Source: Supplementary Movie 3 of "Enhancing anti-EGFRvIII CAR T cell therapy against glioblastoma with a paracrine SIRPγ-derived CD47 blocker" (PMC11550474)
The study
The authors make human T cells carrying a chimeric antigen receptor (CAR) against EGFRvIII, a tumour-specific form of the EGF receptor, with or without secretion of SGRP, a CD47-binding protein. They test these cells on glioblastoma cells in culture and in mice; CARs against CD19 serve as controls.

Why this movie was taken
It is one of a set of co-culture time-lapses pairing each CAR T cell type with EGFRvIII-positive or EGFRvIII-negative tumour cells. Here U251vIII cells, a human glioblastoma line made to express EGFRvIII, are with anti-EGFRvIII CAR T cells that do not secrete SGRP. Tumour cells were plated as a monolayer 24 h before T cells were added. Green: nuclear EGFP in tumour cells, used as a viability reporter. Red: mCherry in CAR T cells. Grey: brightfield. Single panel, Incucyte, 10X objective, images every 4 h for 72 h. The effector-to-target ratio of this movie is not stated (1:1 in the matching figure panel). No clock or scale bar.

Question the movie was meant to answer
How do the tumour cells and the CAR T cells behave over time when cultured together?

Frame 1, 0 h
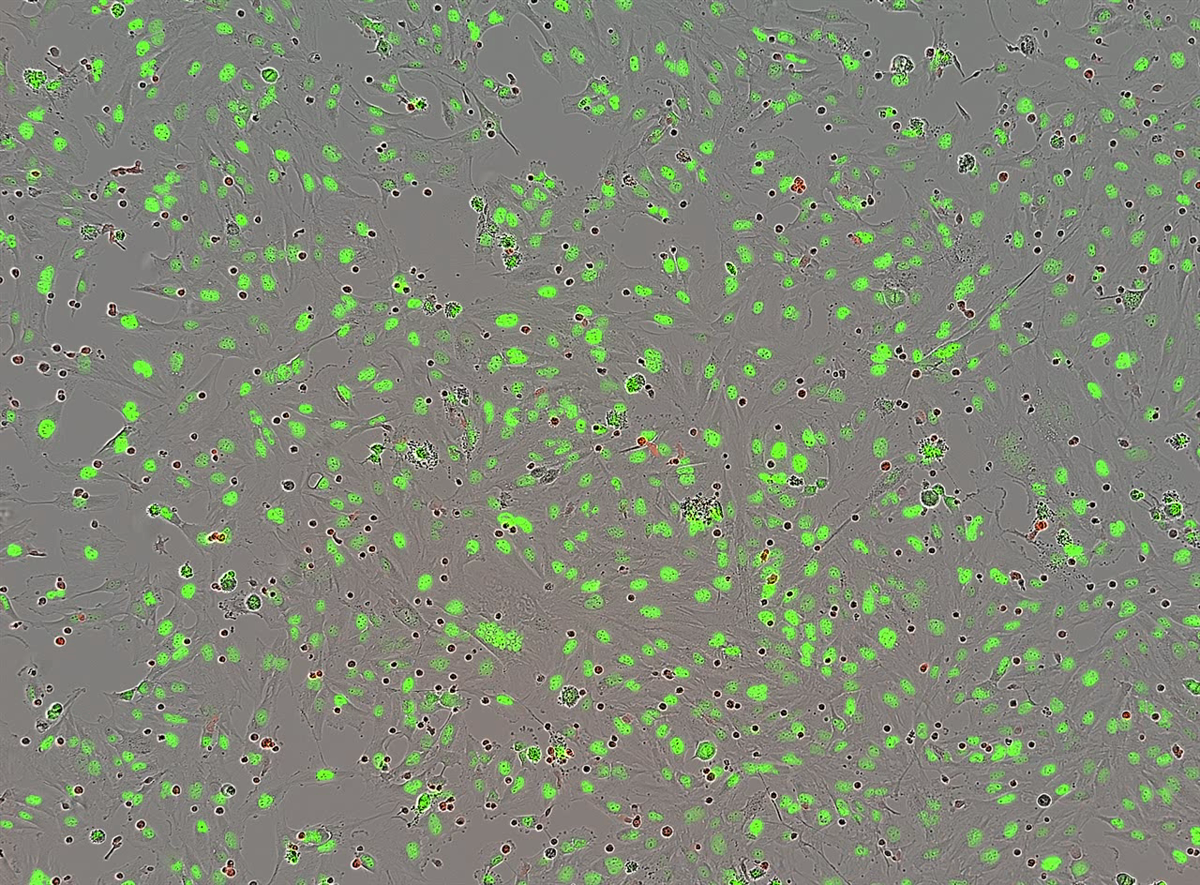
Two human cell populations meet here. U251vIII glioblastoma cells grow as an adherent sheet and display EGFRvIII, while T cells carry a CAR that binds it. In CAR T cells generally, binding triggers signalling without peptide-MHC recognition: the T cell stops, forms a synapse, delivers perforin and granzymes, secretes cytokines, and later divides. The movie probes whether these cells can find and destroy the tumour layer over three days, and whether they expand while doing so. An intact tumour nucleus retains EGFP, so loss of that signal should report death.

At this point the tumour layer is largely alive. Its cells are flat and spindle-shaped, nearly confluent apart from some bare patches, and most have smooth oval EGFP-positive nuclei with dark nucleoli. Brightness varies between cells, probably through unequal reporter expression, and one giant cell holds a cluster of nuclei. Some tumour cells are already rounded and granular; one frame cannot tell early CAR killing from background death after plating. The T cells are small, round and mostly scattered singly over the sheet, as expected before activation and expansion. Only some show clear mCherry, so the rest may express it weakly or be untransduced. A few touch tumour cells, but contact alone does not show a synapse.

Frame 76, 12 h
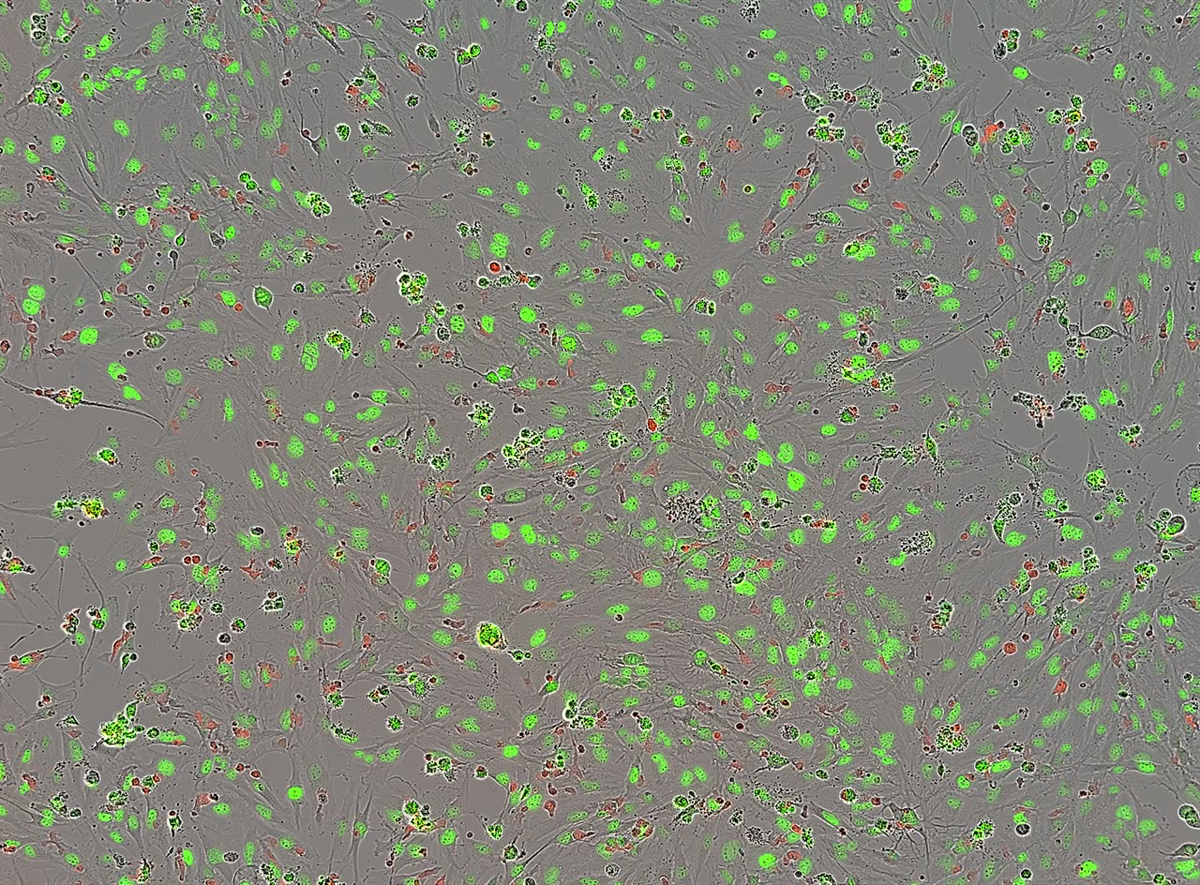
The CAR T cells have engaged the tumour layer, and killing appears to have begun. By 4 h most of the small round T cells had flattened or elongated against the glioblastoma cells, and mCherry-positive cells now lie along and between them. This probably reflects CAR-driven adhesion and actin remodelling, though settling and crawling could contribute. More T cells show clear mCherry, so weak early expression explains the earlier dim ones better than lack of transduction; activation may raise expression. Division is not evident.

Tumour damage follows more slowly. Between 8 and 12 h many more cells round up, retract and bleb, often with T cells attached, as expected if granzymes trigger apoptosis. The multinucleated giant cell, still flat at 8 h, has collapsed into a compact body. Most of the layer remains spread, with oval nuclei. Many collapsed cells still carry EGFP, so its loss lags behind injury and is a late death marker, not an immediate one.

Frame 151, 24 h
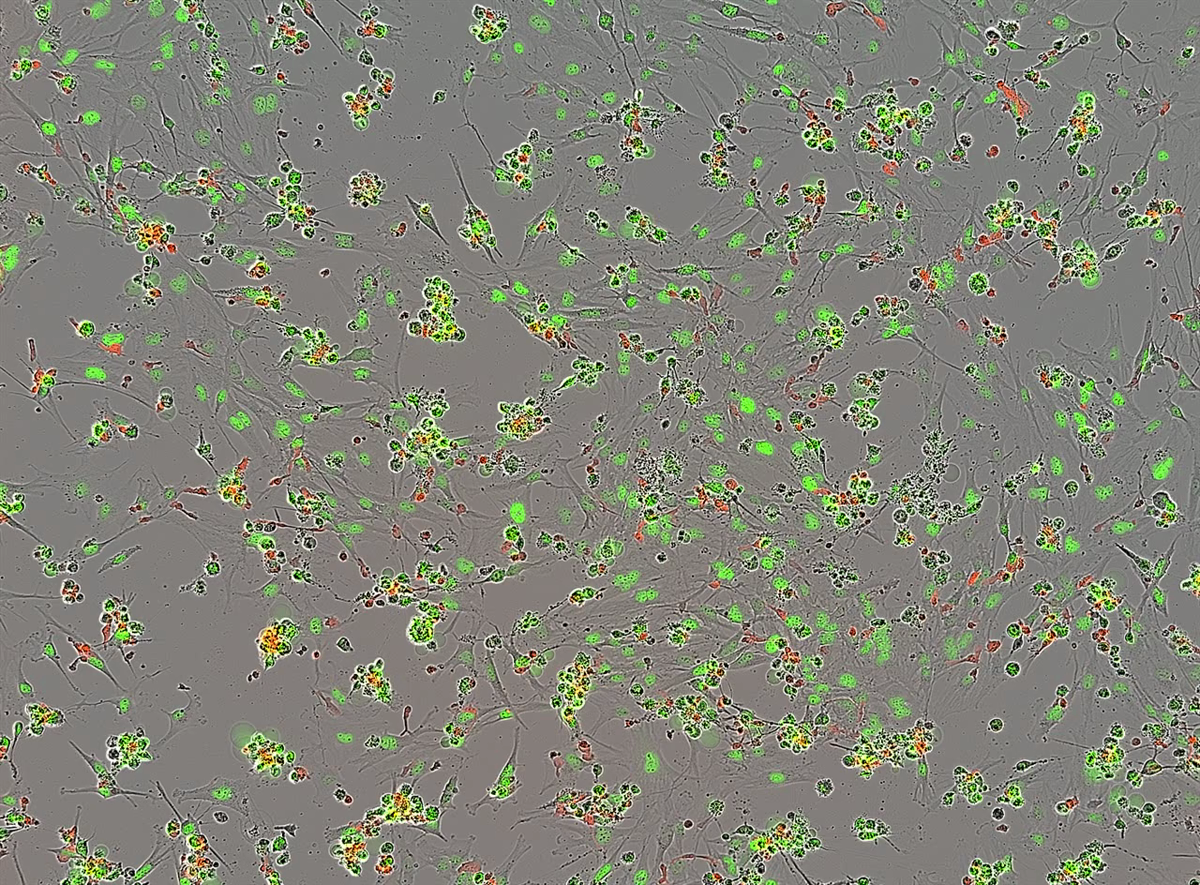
The CAR T cells are now breaking up the tumour layer, with killing outpacing any regrowth. Rounded, blebbing glioblastoma cells increase steadily from 16 h, and by 20 to 24 h bare substrate has opened where the sheet was continuous. Survivors are thinner, often stretched between long processes, and the centre holds together longest. Apoptotic cells normally lose their adhesions, and the loss of neighbours probably lets survivors retract too.

T cells and dying tumour cells have gathered into compact clusters, where mCherry and EGFP overlap. T cells probably collect on targets they recognise, while retraction and T-cell traction pull the remains together. Clusters richer in mCherry could reflect recruitment, higher expression or early division; these frames cannot separate them.

Flat EGFP-positive nuclei have fallen by roughly a third since 12 h, and many are dimmer, but clustered corpses still shine. The collapsed giant body stays bright through 24 h, so total EGFP still underestimates killing. In the companion co-culture with CD19 CAR T cells, the same tumour line gains nuclei and closes its gaps over this period, so most of the loss here probably depends on the anti-EGFRvIII CAR rather than on culture stress.

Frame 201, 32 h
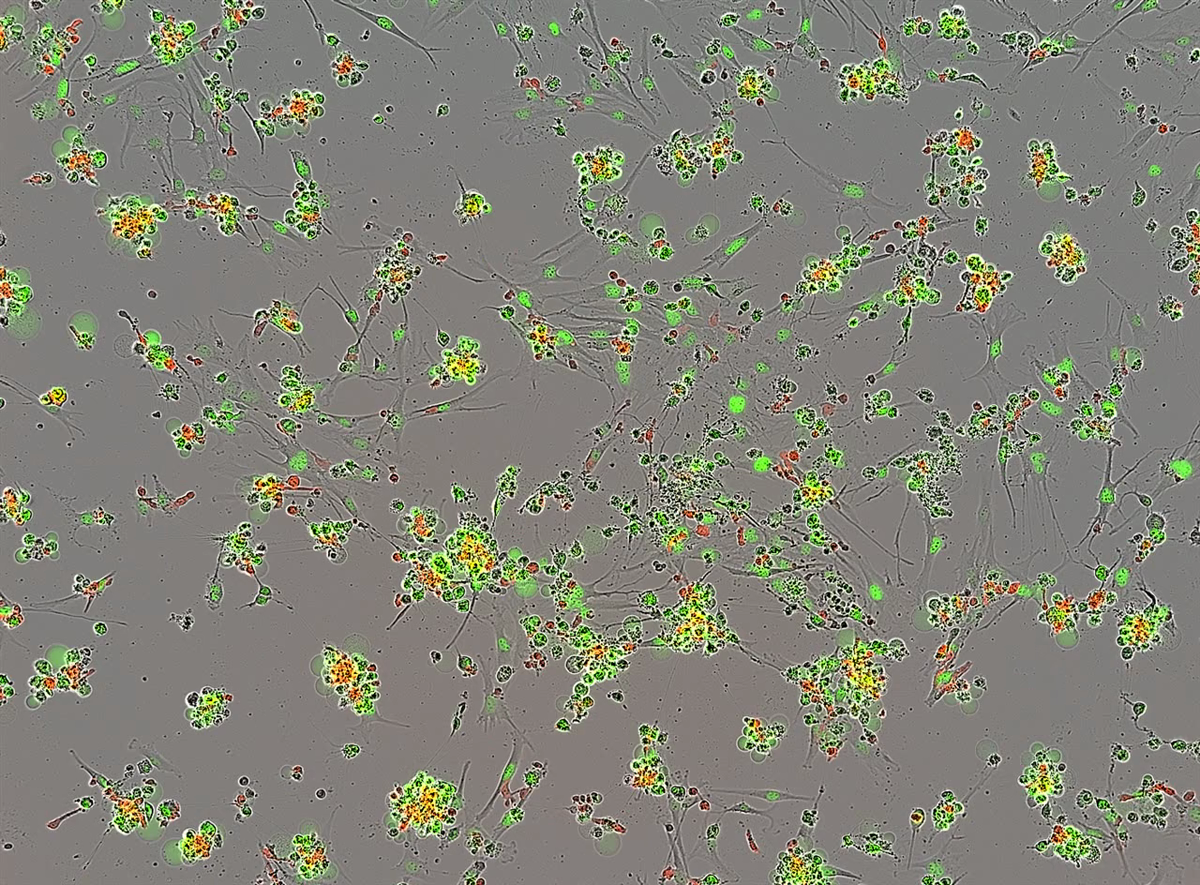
The tumour layer now fails as a sheet: between 24 and 32 h flat, oval EGFP-positive nuclei become sparse and bare substrate takes over much of the field. Even the centre, which had held longest, is reduced to thinned, spindly survivors among dying cells. Losing neighbours leaves the remaining cells with less anchorage, so mechanical collapse probably adds to direct CAR killing.

The T cell–tumour clusters grow larger and fewer. Neighbouring clusters join by 28 h, and a large aggregate forms by 32 h where separate ones had stood, probably drawn together by contracting tumour processes and T-cell adhesion. mCherry is concentrated in cluster cores, with fewer elongated T cells on open sheet; expansion remains unproven.

Pale, swollen spheres with diffuse EGFP become commoner around clusters. They suggest that nuclear EGFP has escaped into ballooning cells as membranes fail, consistent with secondary necrosis or granzyme-triggered, gasdermin-mediated lysis; no marker here distinguishes these.

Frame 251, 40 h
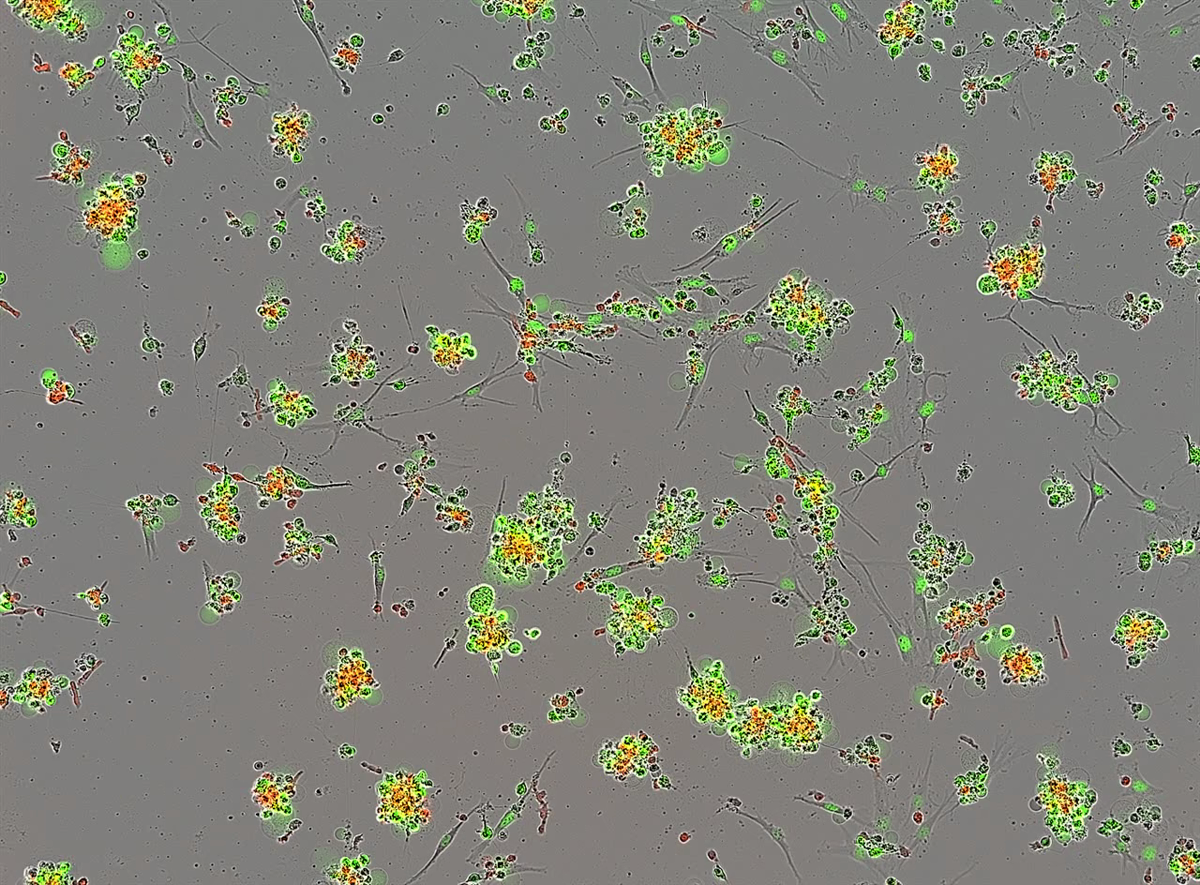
The last connected part of the tumour layer breaks up, leaving T cell-rich aggregates and isolated glioblastoma survivors. At 36 h cells and processes still bridge the centre; by 40 h that mesh has retracted into a few strands and compact islands, with bare substrate between. Its loss within about 4 h suggests that the thinned network gave way under its own tension once killing had removed enough anchored cells.

Aggregates keep merging: two near the top become one between 36 and 40 h, and a lower group closes into a three-lobed mass after an mCherry-positive cell had bridged the gap at 36 h. Contracting processes and T-cell adhesion could both pull them together.

Remaining flat cells are spindly or branched, with EGFP-positive nuclei. Some have elongated T cells alongside, so search continues outside the aggregates. Others have no obvious T-cell contact: they may be low in EGFRvIII, or simply not yet reached while T cells are held among corpses.

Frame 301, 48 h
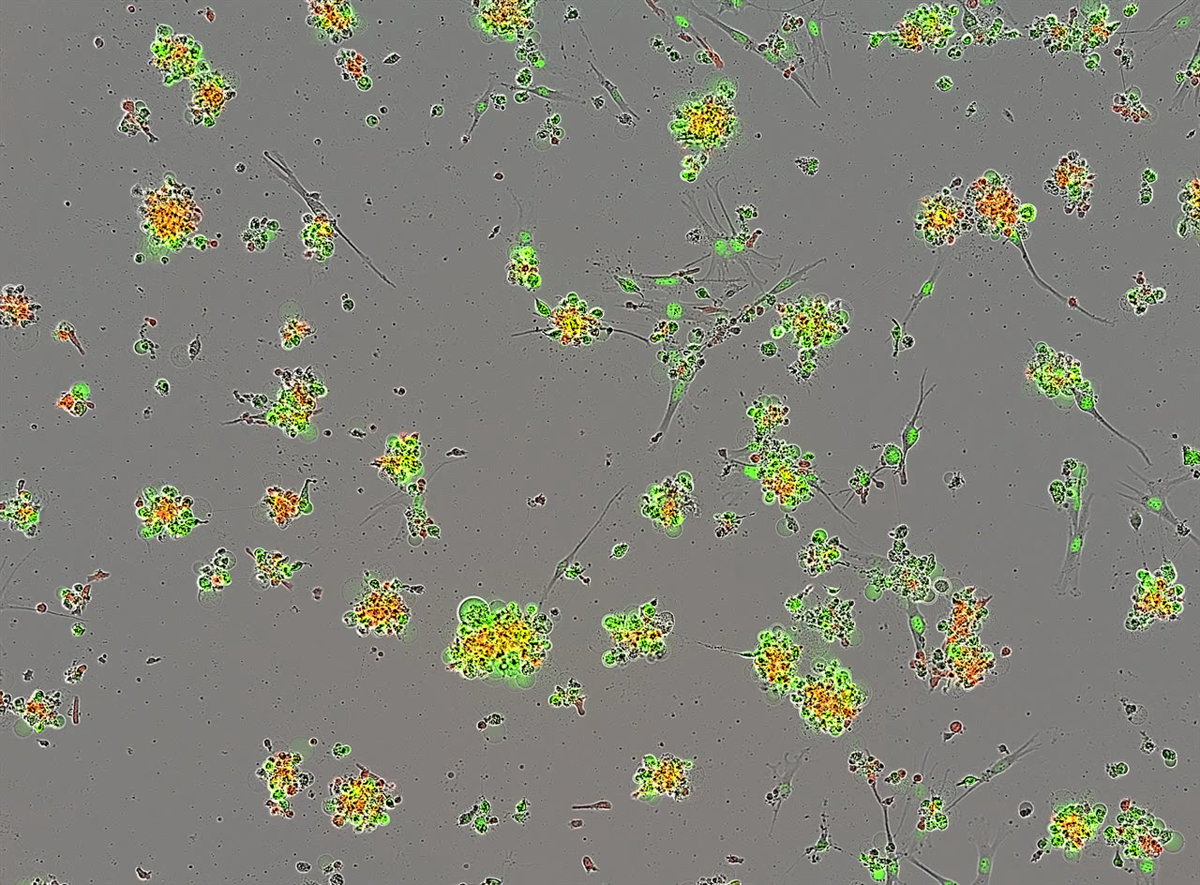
The system has moved from breaking up the sheet to compacting what is left, while the remaining adherent glioblastoma cells are still alive but few. Near the centre, two large T cell–tumour aggregates join by 44 h and round into one mCherry-rich mass by 48 h, probably through cohesion and contraction. Contact does not always last: one lobe of the three-lobed mass separates by 44 h and touches its neighbour again by 48 h. Poorly anchored aggregates can therefore shift; one travels toward its neighbour while a tumour process trails behind it, stretched.

Thin survivors with EGFP-positive nuclei persist, including a branched group in the upper centre, so clearance is incomplete. Some elongated T cells remain on the bare substrate, but most mCherry signal lies within aggregates, and sequestration there may slow the search. Denser mCherry cores could reflect packing as well as division.

A large round body with bright, mottled EGFP rides on the edge of one aggregate from 40 to 48 h. It is probably the giant cell that collapsed by 12 h, so it shows how long a collapsed cell can hold EGFP rather than how ballooned cells behave. A pale, thin-rimmed sphere on an isolated corpse is a better example of ballooning: it swells over these hours while its interior gains faint, even EGFP, which suggests that nuclear EGFP has spread through a body whose outer membrane still holds protein.

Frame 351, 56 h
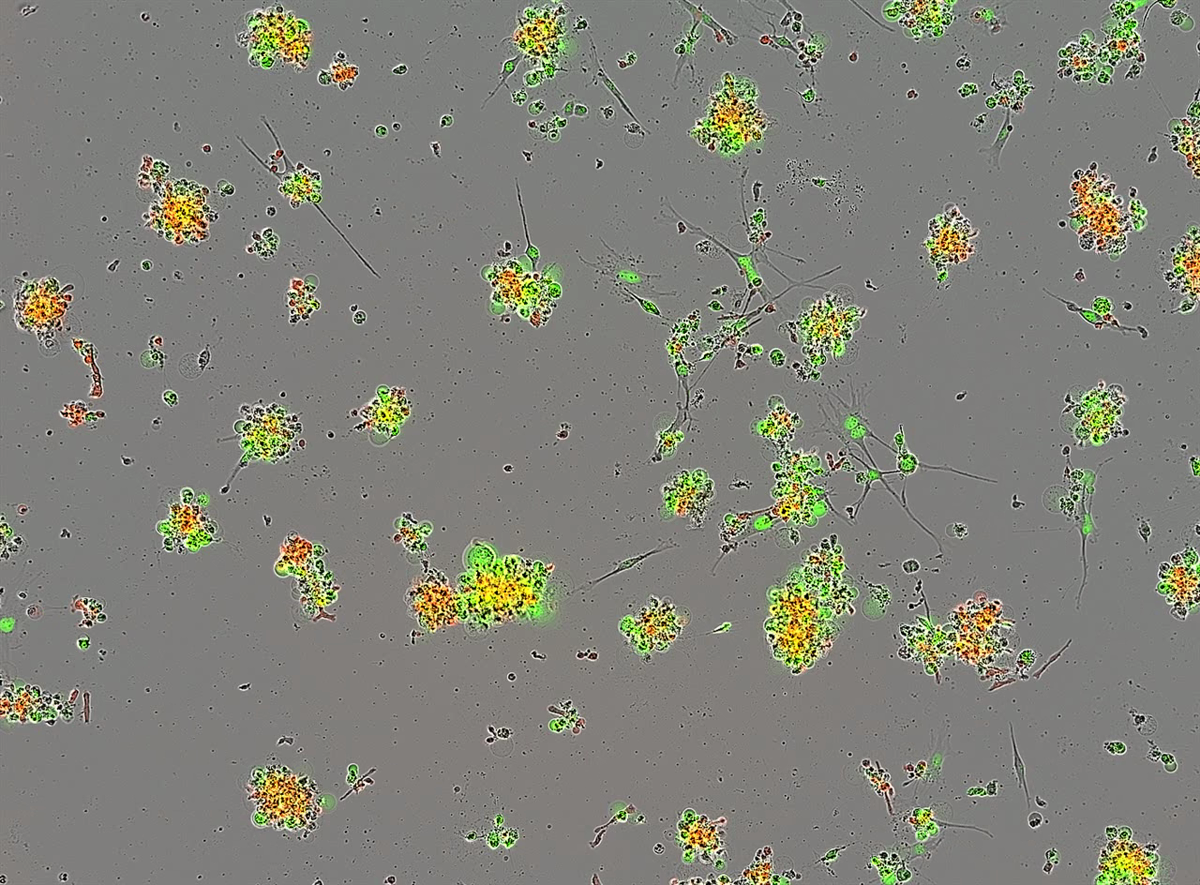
Killing has slowed to attrition: the aggregates consolidate while a minority of glioblastoma cells hold on, and one moves out of an aggregate. Two lower central aggregates, joined only by a neck at 52 h, round into one mass by 56 h, while an mCherry-rich aggregate meets a large EGFP-rich one nearby. On the right, the touching lobes part by 52 h and one joins its other neighbour by 56 h, so cohesion is selective or, probably, limited by chance contact.

A survivor can leave a cluster. On the upper right, a tumour cell whose body sat at an aggregate's edge at 48 h has moved along its own long process by 52 h and lies free by 56 h, still EGFP-positive but with mCherry-positive cells against it. The spindle cell beside the large central aggregate, touching it through 52 h and clear of it at 56 h, was already spread outside it at 44 h, so it is not an escape. A branched group right of centre extends longer processes. These cells have not been effectively killed so far; low EGFRvIII or T-cell exhaustion are possible, but untested.

Elongated mCherry-positive T cells radiate from one lower-right aggregate at 52 h, which weakens my sequestration idea: at least some apparently leave and resume searching. The pale sphere on the isolated corpse loses its EGFP by 56 h while its rim remains, as expected if its membrane has begun to leak. Expansion remains unproven.

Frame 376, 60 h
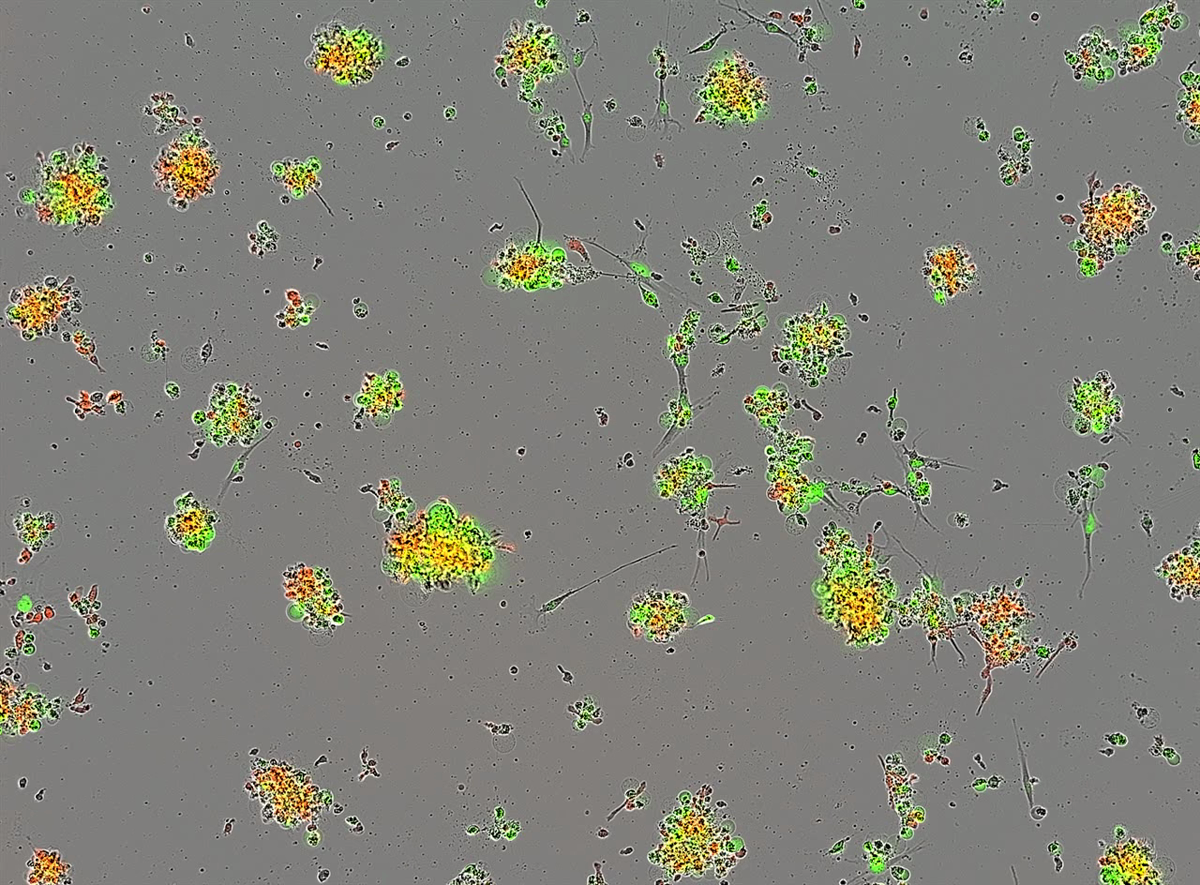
Killing is still going on among the cells that had looked most resistant. The large branched glioblastoma cell above centre, spread with an EGFP-positive nucleus at 56 h, is replaced by rounded bodies and granular debris. The branched group right of centre loses its flat cell, and the rest shrink into short, beaded remnants. On the upper right, the cell that had moved out of its aggregate is gone from the open substrate, and only rounded bodies cling to the aggregate nearby; it had mCherry-positive cells against it at 56 h, so it was probably killed. Long processes, or leaving a cluster, therefore did not protect a cell. These cells were probably reached late, though isolation stress could contribute.

Other survivors remain active. One spindle cell shifts its body and draws out a long process behind it, as in migration, and a flat cell near the upper-centre aggregate keeps its EGFP-positive nucleus despite an mCherry-positive cell alongside.

The large mCherry-rich and EGFP-rich neighbours have fused into one mass, while other aggregates shift position, consistent with weak anchorage. Elongated mCherry-positive cells project from several aggregates, supporting continued T-cell search; division remains unresolved.

